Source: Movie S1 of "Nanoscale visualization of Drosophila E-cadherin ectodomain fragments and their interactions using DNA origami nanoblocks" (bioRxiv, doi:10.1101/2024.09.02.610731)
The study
The authors anchor purified ectodomains of Drosophila E-cadherin, a cell-cell adhesion protein, to block-shaped DNA origami (about 120 × 20 × 10 nm) and image them by electron microscopy and high-speed atomic force microscopy (HS-AFM). There are no cells in the sample.

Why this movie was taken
To watch a single anchored ectodomain in solution. The fragment is the whole wild-type ectodomain, made in S2 cells and biotinylated through a SNAP-tag at its membrane-proximal end. It binds streptavidin on one long side of the block, which has five sites about 21.5 nm apart. Imaging is in tapping mode on APTES-coated mica, in buffer with 4 mM CaCl2 and 10 mM MgCl2, at 25°C. There is no fluorescent marker; the colour scale is surface height, brighter normally being higher (no height scale is given). Single panel, 60 × 60 nm field, 0.3 s per frame, six frames, clock printed from 0 s to 1.5 s. No structure is labelled in the first and last frames.

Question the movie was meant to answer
What does the single anchored ectodomain look like over time, and does anything about it change from frame to frame?

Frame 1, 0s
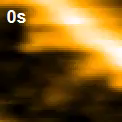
The system is one molecule of Drosophila E-cadherin, the protein that joins epithelial cells at adherens junctions, held on a DNA origami block instead of a membrane. Its ectodomain is a chain of seven cadherin repeats followed by EGF-like and laminin-G domains nearest the membrane. Calcium stiffens most linkers between repeats, but the one between repeats 2 and 3 lacks calcium-binding residues, and the chain bends there or nearby. In earlier AFM of this ectodomain the membrane-proximal part was a globule about 7 nm tall and the distal repeats a thin strand about 3 nm tall, sometimes knotted near the end (PMC8325961). Here the globular end is tethered through biotin and streptavidin, so the strand should be free to move. The experiment asks what form it takes and whether it flexes.

Two structures could be this molecule. A broad, blunt arm reaches very roughly 15 nm from the block's long side; it is as tall as a second lobe about 23 nm farther along, close to the spacing of the anchoring sites, so its base probably includes streptavidin and perhaps the globule. From that second lobe a much lower strand runs out over the mica to a rounded end about 13 nm away. Its low height and tadpole shape resemble the mobile distal parts in a companion recording of neighbouring ectodomains, so it is probably an extended distal strand, although faint patches elsewhere on the mica make this uncertain. No partner cadherin is evident.

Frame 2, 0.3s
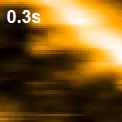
The ectodomain appears to have changed shape within 0.3 s, in both places where it might lie. The arm's base keeps its height, but its outer part has narrowed: the dip beside it has cut inward, leaving a slimmer arm along the side facing the neighbouring lobe. The arm still ends in a knob nearly as tall as its base, so the outer part has not simply settled onto the mica. The arm's tip lies about 4 nm closer to the block's original position, but the ridge and the neighbouring lobe moved 1.5-2 nm the same way, so the true retraction is only about 2 nm.

The low strand on the neighbouring lobe has shrunk more clearly. Its rounded end is gone from the mica, and only a blunt stub reaching about 9 nm remains. If this strand is the distal repeats, they have swung or folded back toward their anchor, probably by thermal motion at a flexible linker, although the tapping tip could have pushed them or the strand could have risen out of contact. Isolated single-line streaks nearby may be loosely held protein or scan noise, and do not show a second cadherin.

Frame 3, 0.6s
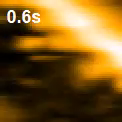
The arm has reversed its earlier change: its outer part stands broad and high again and its tip lies about 5-6 nm farther from the block, while its base, the ridge and the neighbouring lobe moved only about 1 nm, so drift does not explain the longer reach. The end is a distinct knob as tall as the base, joined to it by a slightly lower waist. A compact end on a thinner neck would suit folded distal repeats, whose strand is known to carry a small knot near its tip, but this knob is taller than such a strand should be if it lay flat. The arm's edge facing the neighbouring lobe has also drawn back roughly 3 nm. Probably thermal motion moves the outer part about a flexible linker, without any repeat itself unfolding.

Abrupt edges along scan lines, and a thin streak near the arm's previous edge, suggest that the arm moved while it was being scanned. The outline may therefore mix conformations, and poor tip tracking or tip pushing could exaggerate the reach.

The low strand is now hardly visible beyond the neighbouring lobe: it has either folded in against its base or moved too fast to be traced. The two structures thus change in opposite senses here, one extending while the other stays shrunken.

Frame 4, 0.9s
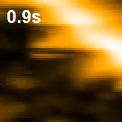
The arm has drawn its outer part back again. Its end lies about 7 nm nearer the block and tapers where a tall knob stood, while the base remains. The ridge and the neighbouring lobe moved no more than about 1-2 nm, so the retreat is mostly the arm's own, and its attachment evidently held. The long reach at 0.6 s was therefore brief. Such back-and-forth suits thermal bending at a flexible linker, rather than progressive unfolding or detachment, though tip forces or tracking error at 0.6 s could account for part of it.

The thin streak beside the arm has returned, taller and at nearly the same place relative to the block. That makes random scan noise less likely: the outer part may revisit this position, or a thin, mobile part of the chain may lie there. A shift during scanning cannot be separated from a fixed gap here.

No low strand can be traced outward from the neighbouring lobe, so that candidate for the distal repeats stays folded in or untraceable. A faint patch lies farther out on the mica with no visible link to the block, and cannot be assigned to the protein.

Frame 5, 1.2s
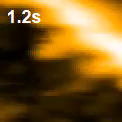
A low strand has extended again from the neighbouring lobe. It runs obliquely about 17 nm over the mica, where nothing could be traced at 0.6 and 0.9 s, and it thins toward its end. It is much lower than the arm, as distal cadherin repeats lying on the surface should be, and its reappearance from the same lobe makes an extended, then folded, then extended distal chain more likely than a chance patch. Its direction differs from that of the strand at 0 s, so it may also have swung about its base.

The arm has swung toward the neighbouring lobe while its reach shortens by only about 1 nm. Its edge on that side moves about 5 nm and its opposite edge 2-4 nm, with the ridge and lobe nearly still, so it pivots and widens rather than drifting. Probably thermal motion bends it at a flexible linker, though the tapping tip could help.

The arm now fills the gap seen at 0.9 s and covers the place of the isolated streak. This supports the idea that the streak was the arm's outer part caught there for a line or two, and makes a separate thin segment less necessary. Spanning several scan lines, the arm probably stayed longer in this position.

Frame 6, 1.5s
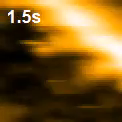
The arm has swung partly back, undoing some of the previous pivot: its edge facing the neighbouring lobe returns by about 2-3 nm while the ridge drifts about 1 nm or less. A thin streak joined to the arm reaches about 4 nm beyond its end, so the outer part was perhaps caught extended for about one scan line. That fits a flexible linker sampling positions faster than the 0.3 s frame, although a tip-tracking error would look similar. Fainter streaks on bare mica show that single lines alone are weak evidence.

The low strand on the neighbouring lobe has become a broader patch reaching about 13 nm from it, with an abrupt edge along a scan line. The distal repeats, if that is what it is, still lie out over the mica but have changed shape, probably while being scanned.

Over 1.5 s the low strand is extended at 0 s, drawn in by 0.6-0.9 s and out again from 1.2 s, while the arm extends, retracts and pivots on its own schedule. Both bases persist. Either structure therefore behaves as a flexible chain on a steady anchor rather than a rigid rod, with no sign of detachment or lasting unfolding. Which linker bends, and how far the tip drives it, remain unresolved.

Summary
E-cadherin holds epithelial cells together through a chain of extracellular repeats that must reach a partner on the neighbouring cell. Here one Drosophila ectodomain is tethered at its membrane-proximal end to a DNA block, with no partner evident, so its distal end can probably move freely. Two structures beside the block change, about one anchoring-site spacing apart. A low strand, probably the distal repeats, extends from one lobe to a rounded end about 13 nm away at 0 s, shrinks to a stub by 0.3 s, cannot be traced at 0.6-0.9 s, runs out about 17 nm at 1.2 s and becomes a broader patch at 1.5 s. A taller arm is broad at 0 s, slimmer at 0.3 s, reaches about 5-6 nm farther at 0.6 s, draws back about 7 nm by 0.9 s, pivots at 1.2 s and swings partly back at 1.5 s. Thermal bending at flexible linkers probably drives these changes, perhaps helped by the tip. Both bases persist throughout.

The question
The movie answers this partly. The ectodomain's outer part extends, shrinks and swings within fractions of a second while its base stays put, but nothing is labelled and two structures fit. The low strand has the height and tadpole form expected of distal repeats, and resembles the parts that join and separate in a companion recording of neighbouring ectodomains; it is faint, however, and unconnected patches on the mica can be as high. The arm's movement is the better measured, because the ridge and the neighbouring lobe shift far less, but its height suits streptavidin or the membrane-proximal globule more than a strand lying flat. One molecule over six frames cannot separate thermal motion from tip pushing, locate the bending linker or show how common these shapes are.

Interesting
1. Both candidate chains are shorter than a straight one. Seven cadherin repeats at about 4.5 nm each would span roughly 30 nm before the membrane-proximal domains. The distal repeats may be folded, as the calcium-free linker between repeats 2 and 3 and the knotted strand seen in earlier AFM would allow (PMC8325961). Moderate confidence, because part could lie over the block or point upward. Truncated fragments, or a tag on the N-terminal repeat, would test it.

2. The low strand and the arm do not move together: the arm is longest at 0.6 s, when the strand is drawn in. They are probably separate objects at different sites, and one may be streptavidin with little or no cadherin. Low confidence on which is which. Blocks carrying streptavidin alone, or a single occupied site, would settle it.

3. Motion is concentrated away from the anchor, so a steadier proximal base and mobile distal repeats could help cadherin search for partners. Moderate confidence in the motion, low in its thermal origin: fast scanning can even pull streptavidin off biotin on DNA origami (PMC7496922). Single-line streaks, about 5 ms each, suggest faster positions still, but similar streaks occur on bare mica. Compare linker mutants, calcium removal, several tapping forces and rotated scan directions.

